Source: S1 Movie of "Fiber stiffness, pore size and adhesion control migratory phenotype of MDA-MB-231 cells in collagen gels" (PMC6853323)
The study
The authors embed MDA-MB-231 cells, an invasive human breast cancer line, in porous 3D rat tail collagen gels (1.85 mg/ml) set at different temperatures, with or without TGF-β. They ask how the gel's local structure and mechanics relate to cell shape and migration.

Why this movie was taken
It is one of three example movies, each showing a cell of a different migratory phenotype, sorted by eye, in an LT gel (cooled on ice, then set at room temperature before warming to 37°C). The caption does not say whether TGF-β was added. Green is LifeAct-GFP, marking filamentous actin; red is fluorescently labelled collagen. Single panel: a tilted 3D view of a spinning-disk confocal stack (63x objective), with a grid. The thin coloured line is the cell's track, coloured by time (colour bar and clock at lower right). One frame every 20 min; the clock runs from 0 to about 16 h. Scale bar 30 µm.

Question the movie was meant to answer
How do the cell's shape and position change over time relative to the surrounding collagen fibres?

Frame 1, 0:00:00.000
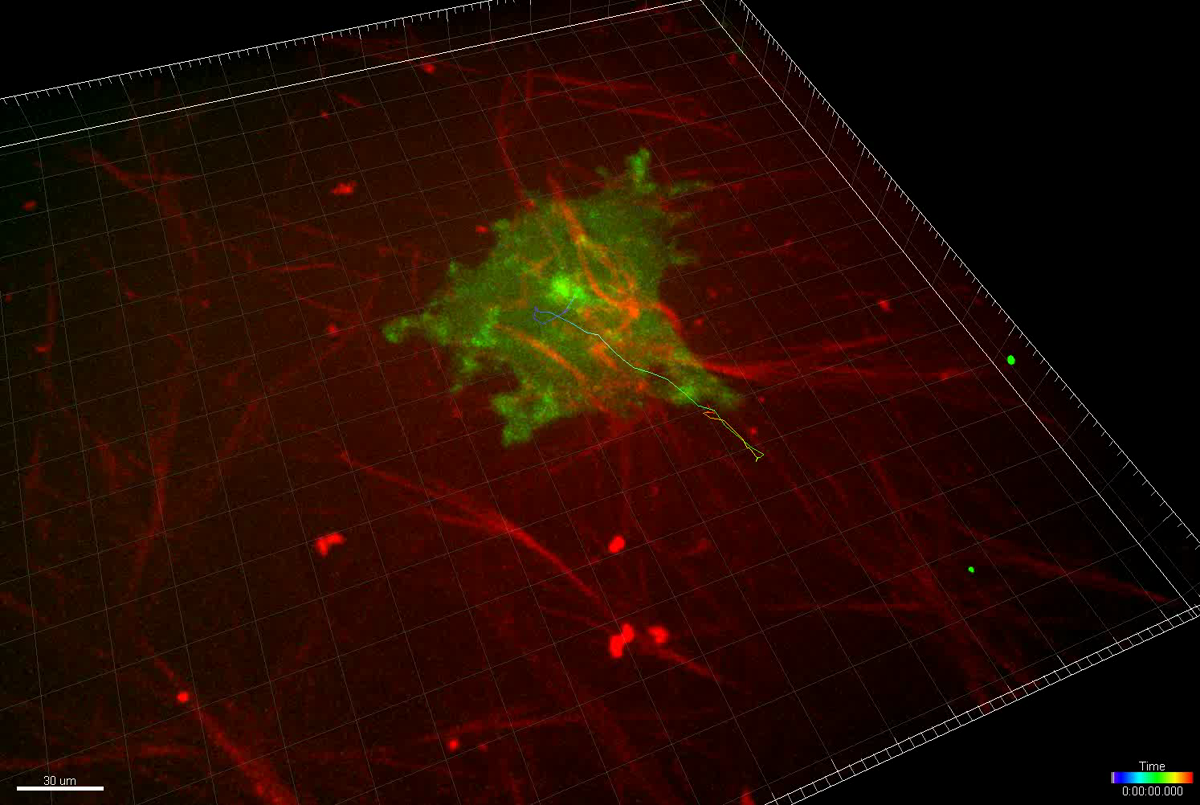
This MDA-MB-231 cell is broadly spread and has no single dominant front. LifeAct-GFP, which reports F-actin, fills a flattened, many-lobed body roughly 100 µm across, with blunt and finger-like protrusions on several sides and a brighter actin-rich patch near its middle.

In other work, mesenchymal cells in collagen push out protrusions by actin polymerisation, grip fibrils through integrins, and pull with actomyosin. Migration requires one protrusion to win and the rear to release; pores and fibre alignment can guide that choice, while pulling can rearrange the fibres. Gelling collagen at lower temperature generally gives thicker bundles and larger pores, and here long, separate bundles cross a sparse background. The movie asks how the cell's shape and position change within this network.

Curved, dense collagen bundles overlap the cell body, and others converge on its edge beside a tapering protrusion. The cell is probably already attached and pulling, but without an image of the gel before the cell spread, bundles formed during gelling could look the same; the projection also cannot show whether fibres lie above, below or wrapped by the cell. The track, drawn in full from the start, previews a later displacement along that protrusion's direction, but the cell has not yet committed to it.

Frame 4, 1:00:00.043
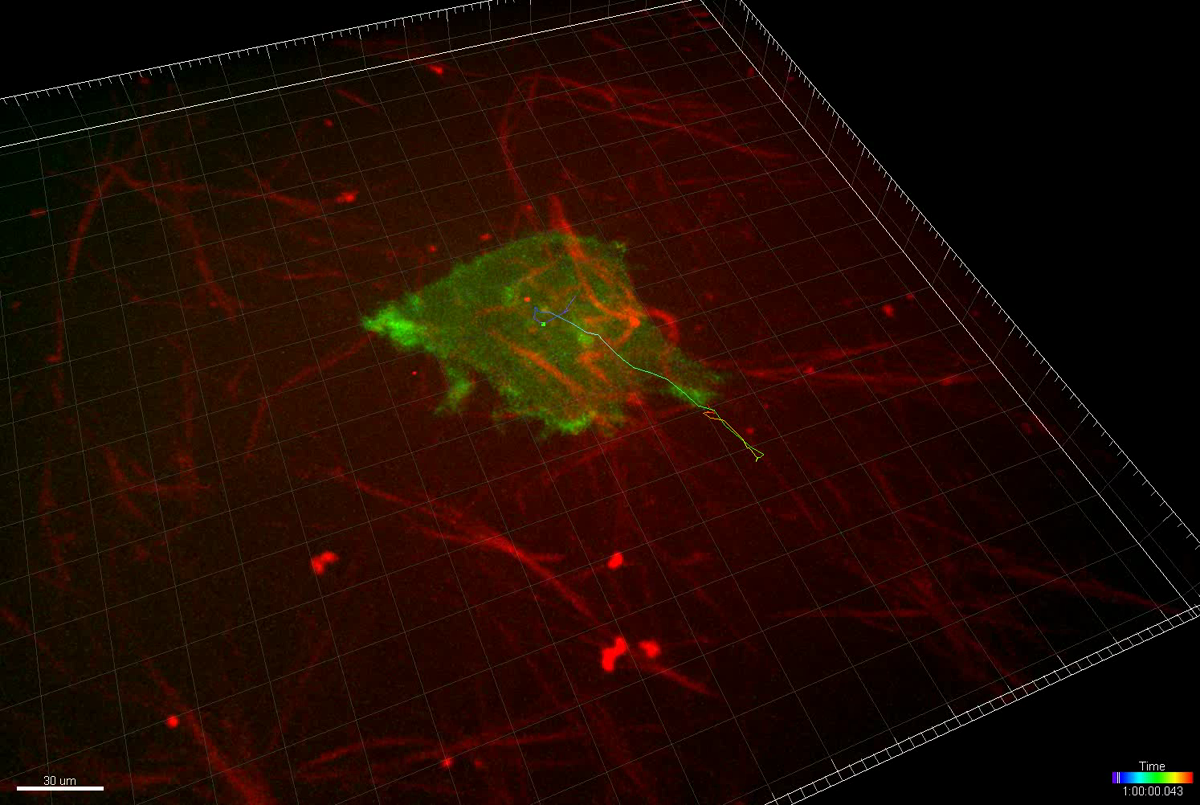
The cell is pruning protrusions while still testing opposing directions, and it has made little net progress. The lobe on its far side, reaching away from the large collagen aggregates, shrinks to a thin spike by 40 min and is nearly gone by 1 h, leaving a smoother edge. The pointed end opposite the converging bundles and the tapering protrusion beside them persist, so the cell is becoming roughly triangular.

LifeAct-GFP shows F-actin enrichment shifting: the central patch fades within 20 min, a bright patch appears at the tapering protrusion at 40 min, and by 1 h the strongest signal is at the opposite tip. Probably actin assembly and actomyosin contraction compete between ends held by adhesions, though LifeAct cannot separate polymerisation from bundling or local thickness.

The collagen shows that the cell had been pulling at the tapering side. The bundle that met the protrusion there recoils: its near part moves about 5 µm away from the cell and its tip fades and draws back further, while the same bundle farther out stays put. Tension on it is probably easing as the protrusion's grip weakens. Distant aggregates shift together, which is drift rather than traction, and the bundles crossing the cell keep much the same arrangement.

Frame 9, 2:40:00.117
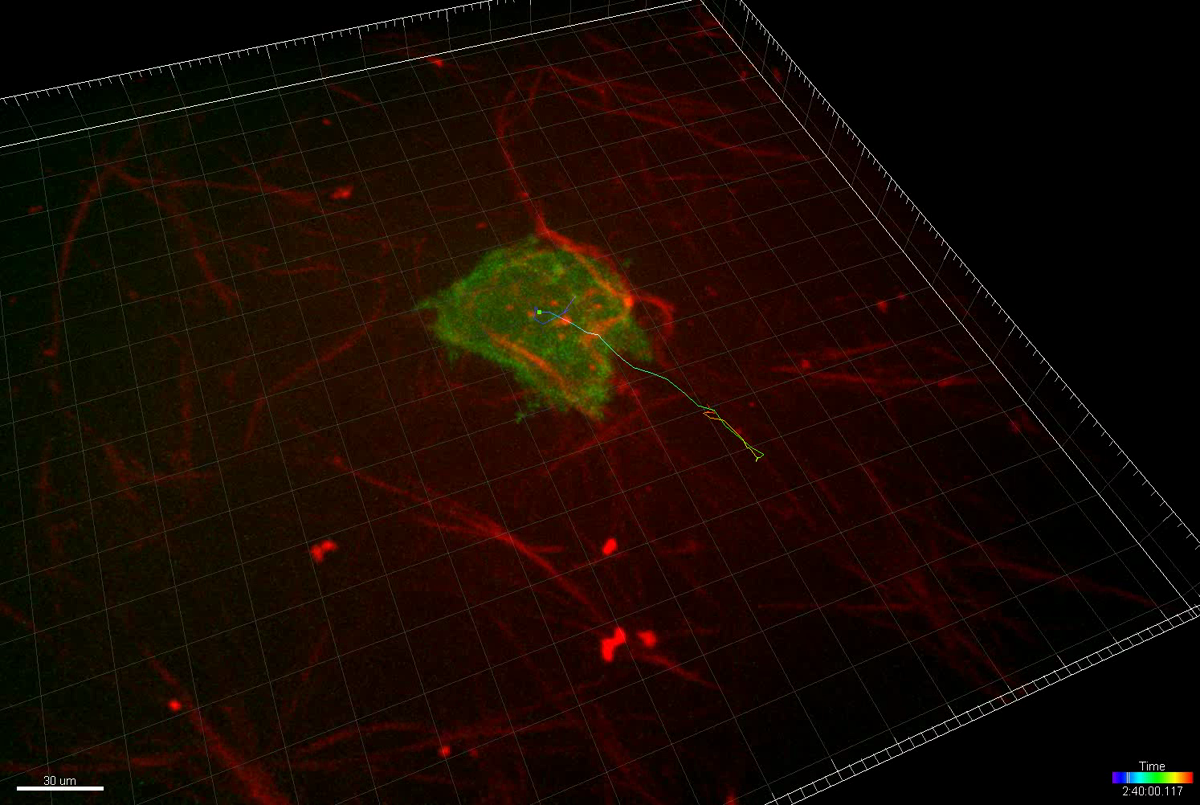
The cell is pulling in both ends and rounding up rather than choosing a front. Most of the retraction comes early: by 1:20 the actin-rich tip has withdrawn and the opposite tapering protrusion has shortened sharply. The cell's span falls by about a third by 2:40, while its centre hardly moves. The tapering side briefly re-extends small protrusions at 1:40 and 2:20, but neither lasts, so the cell is still probing there without a stable hold. The brightest LifeAct-GFP patches disappear with the tips, so the F-actin enrichment at 1 h did not mark a lasting front. Adhesions at both ends probably failed under actomyosin tension.

The collagen relaxes with the retraction. The near end of the bundle beyond the lost protrusion draws back a further 3 µm or so, mostly by 2:00, while its farther part keeps still. The bright node of the thick bundle at the cell's margin shifts about 5 µm, mostly between 1:00 and 2:00. Both fit release of fibres the cell had been holding taut. The thick bundle now follows the curved margin instead of crossing the interior, mainly because the edge drew in. More collagen spots appear within the cell outline, perhaps bent or internalised collagen, though projection cannot show whether they are inside.

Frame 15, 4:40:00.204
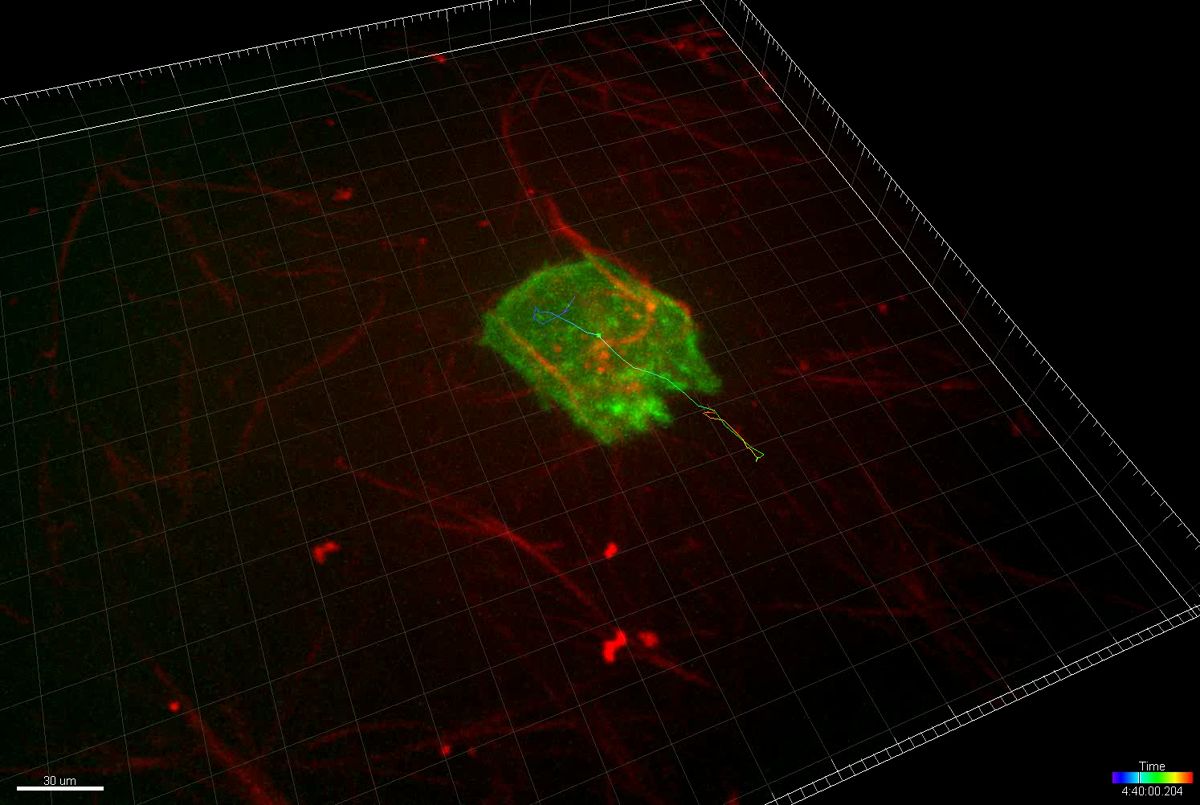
The cell has now chosen a front and begun moving as a unit toward the side where it had been probing, so the rounding up at 2:40 was a pause before polarising. A lobe pushes out past the hooked bundle by 3:20, then broadens beside a second lobe. The far end throws out a competing protrusion at 3:20, then withdraws it, and the rear becomes smooth as it advances. The cell centre shifts about 20 µm, mostly after 3:20.

LifeAct-GFP brightens strongly in the leading lobes only from 4:20, so F-actin enrichment follows the commitment; probably it reflects denser assembly or bundling at the new front, though cell thickness could contribute.

Collagen at the cell's side now moves with it: the marginal bundle and its bright node shift forward and the hooked fibre is drawn against the edge, while distant aggregates hardly move. That supports local traction on attached fibres rather than drift. Collagen spots also travel with the body, consistent with attached or internalised material.

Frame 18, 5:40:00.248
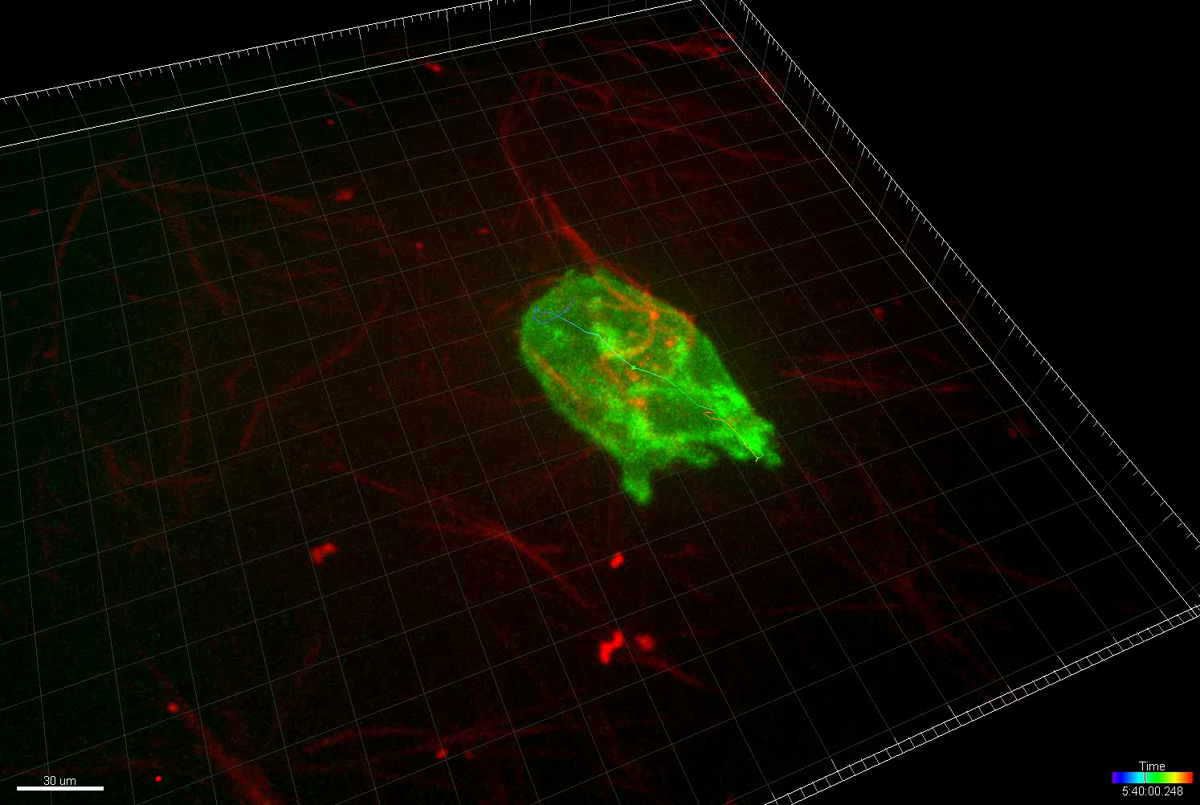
The cell is strengthening its polarity: it elongates along its direction of travel, pushes several front lobes ahead and draws its rear in behind. Its centre barely moves until 5:00, then advances roughly 15 µm by 5:40. The farthest lobe gains about twice that, while the rear rounds off and follows.

The front is still being contested. A middle lobe leads at 5:20 but is drawn back by 5:40, as lobes on either side extend past it; a small side protrusion also comes and goes. LifeAct-GFP brightens in the lobes and in streaks running back into the body, probably from F-actin assembly and bundling, although brightening across the whole cell could partly reflect thickening.

The hooked bundle's node moves only 2–3 µm, so the cell now advances mostly past this collagen. It still strains the gel elsewhere: an aggregate some 20 µm or more beyond the flank shifts about 4 µm in the general direction of travel, while aggregates farther off stay put. That is probably force passed along fibres, though no link between cell and aggregate is resolved. Collagen spots inside the outline move forward with the body, strengthening the case for attached or internalised material.

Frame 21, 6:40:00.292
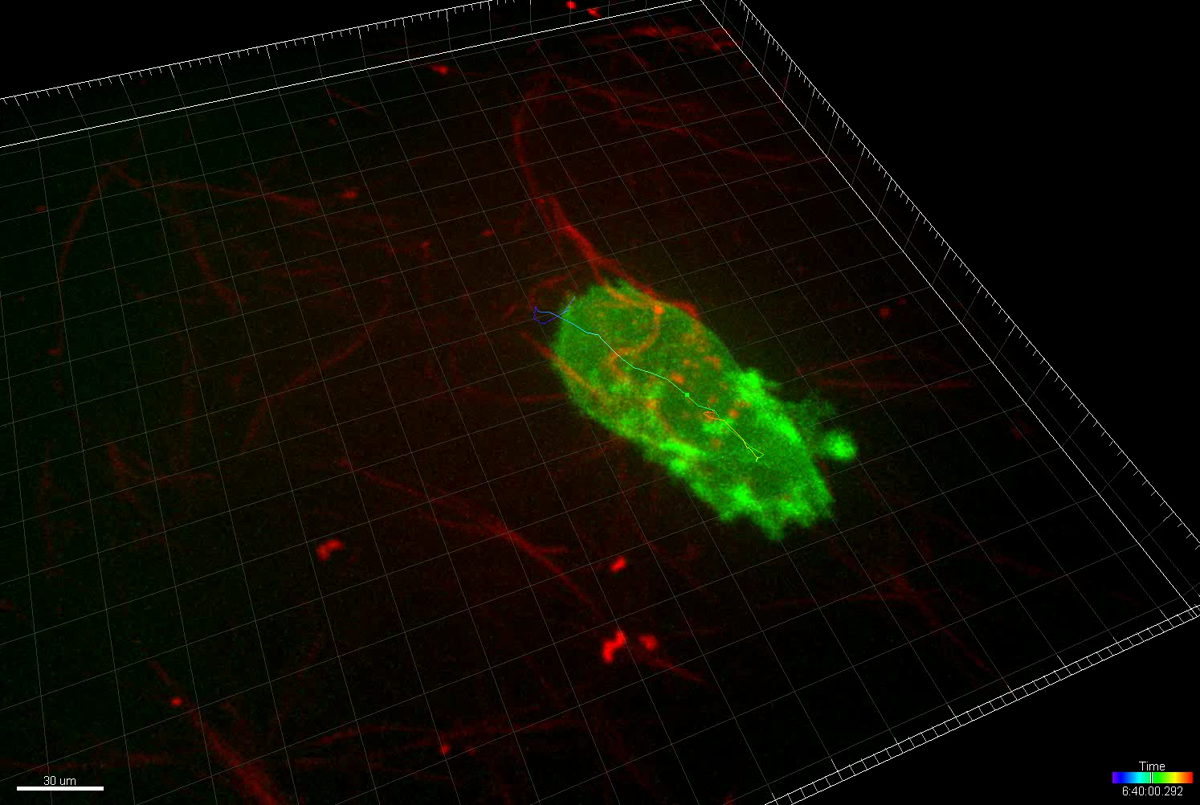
The cell is now advancing persistently, merging its competing front lobes into one broad leading edge. The earlier side lobe withdraws while the leading tip extends, bright with LifeAct-GFP, at 6:00. By 6:20 two thick lobes flank a cleft, and by 6:40 that cleft has filled into a ragged, actin-rich margin. A side protrusion persists beside it, ending in a bright knob. The cell centre moves about 20 µm, roughly half of it in the last 20 min. The rear follows more slowly, so the cell lengthens.

Protrusion probably runs ahead of rear release. The hooked bundle's node stays nearly fixed, and a marginal fibre reappears behind the retreating rear, so the cell slides past this collagen. Ahead of the cell the gel gives way instead: fibres that cross tens of micrometres in front of the leading edge shift about 5 µm toward it, which fits the new front pulling on the network. In other work MDA-MB-231 cells strain collagen most near their poles (PMC3316584).

The outer collagen loop at the flank stays joined to the node, but at 6:40 its free arm is straightened toward the advancing flank, perhaps tugged by the cell. Other collagen spots keep moving forward with the body.

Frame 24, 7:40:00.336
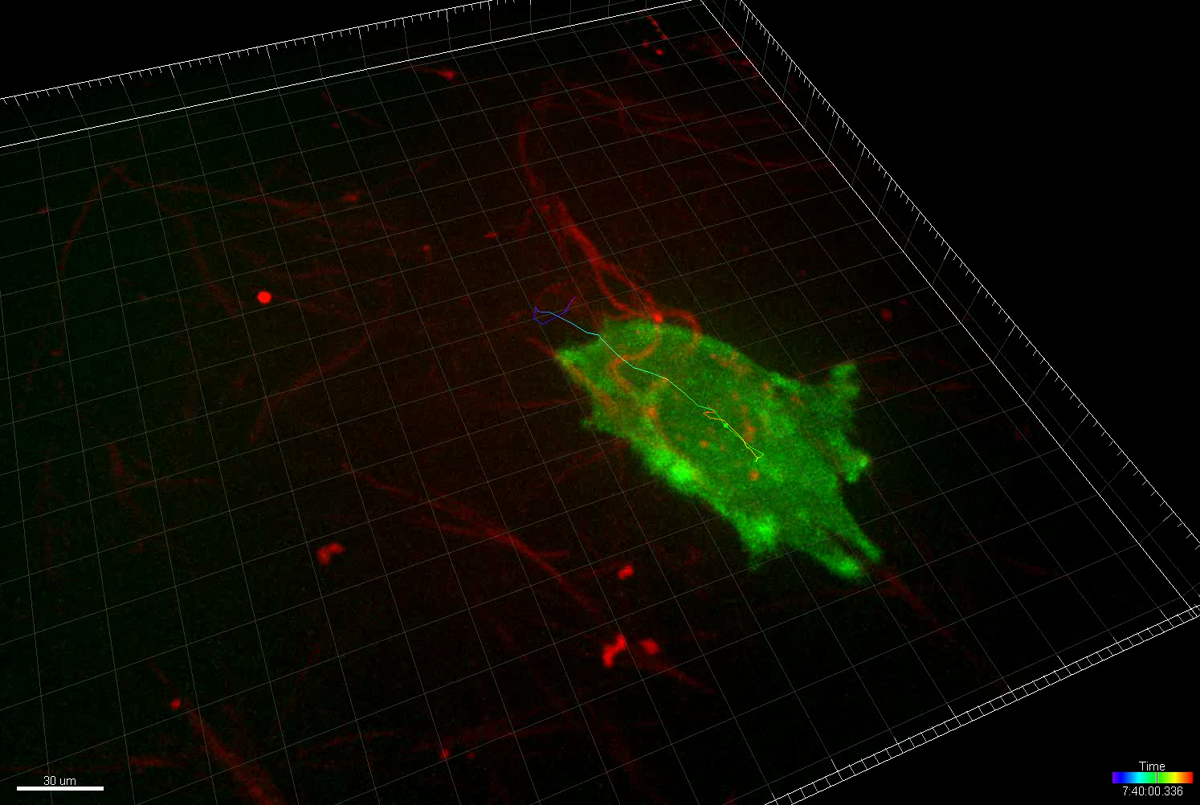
The cell keeps advancing, about 18 µm over the hour, but its broad front splits again into competing protrusions. A single wedge leads by 7:00, broadens by 7:20 and becomes two thin prongs by 7:40, pointing along a collagen bundle ahead; contact guidance is plausible. The front is also drawing that collagen in: where the bundle crosses another fibre, both shift a further 3 µm or so toward the cell, about 10 µm in all since 4:40, until the prongs reach them. On the flank, the knobbed protrusion collapses to spikes, then a wider, two-armed one replaces it. The cell is therefore still sampling directions while it travels.

The rear releases unevenly. Its side beside the hooked bundle slides forward, uncovering fibres, while the opposite corner stays drawn to a point along another fibre, turning the smooth rear angular. Adhesion there probably outlasts the contraction. LifeAct-GFP is dimmer over much of the cell but stays bright along one margin and in some tips, where F-actin is probably denser.

The hooked bundle's node moves at most 2–3 µm beyond general drift. The outer loop curves back into the cell outline by 7:00, so its straightening at 6:40 was brief and elastic.

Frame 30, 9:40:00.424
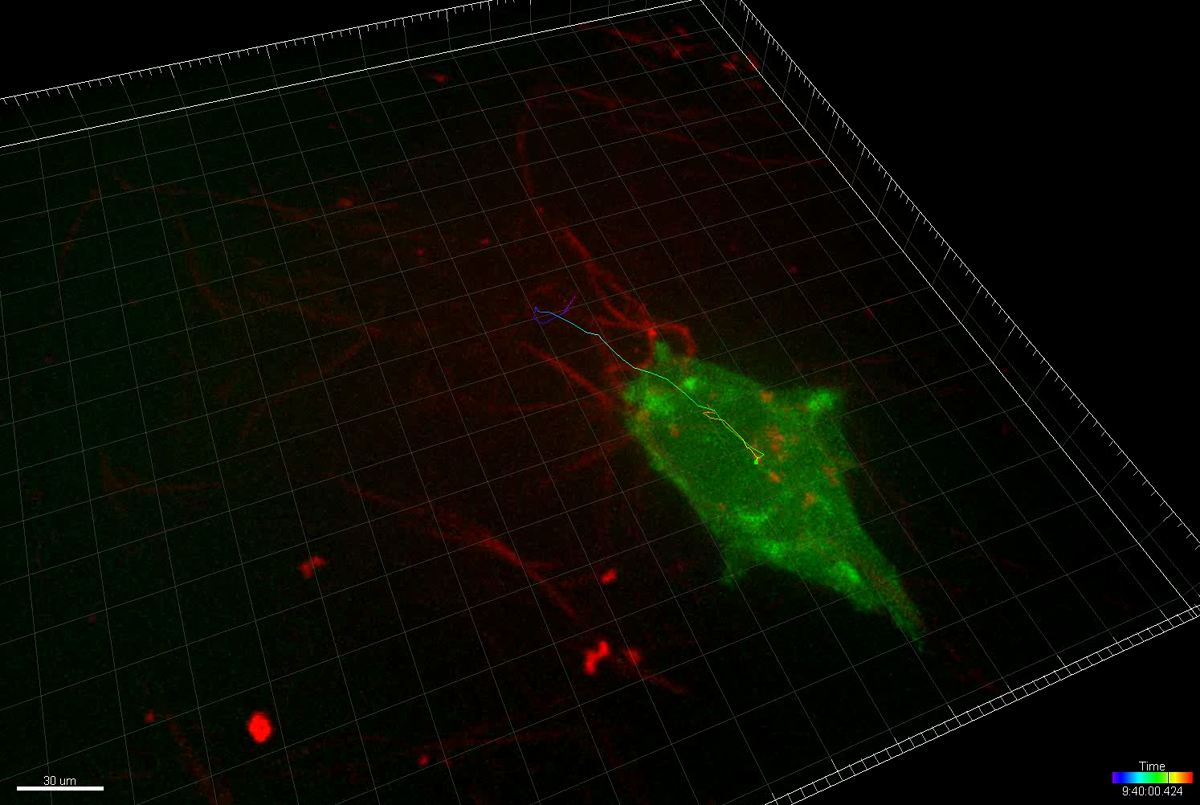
The cell resolves its split front into one pointed protrusion along the collagen bundle ahead, then stalls. By 8:00 the prongs lengthen on either side of that bundle, and by 8:40 they have joined into a single taper with collagen signal along it. This strengthens the case for contact guidance. The centre advances about 17 µm, nearly all before 8:40, and the tip also gains little after 9:00.

The drawn-out rear corner releases by 8:00, uncovering the fibre it lay along, so that hold was temporary. From 8:40 a small point persists beside the hooked bundle, and between 8:40 and 9:00 the bundle's node is drawn about 4 µm toward the cell and held there, beyond the drift of distant fibres. A remaining adhesion at this point is therefore probably under tension, and it may help to stall the cell. The outer loop is now exposed and intact.

The two-armed flank protrusion shrinks, and by 9:40 a bright corner marks renewed probing. LifeAct-GFP patches shift between body and rear rather than concentrating at the tip, which probably means the front's actin-driven push has weakened.

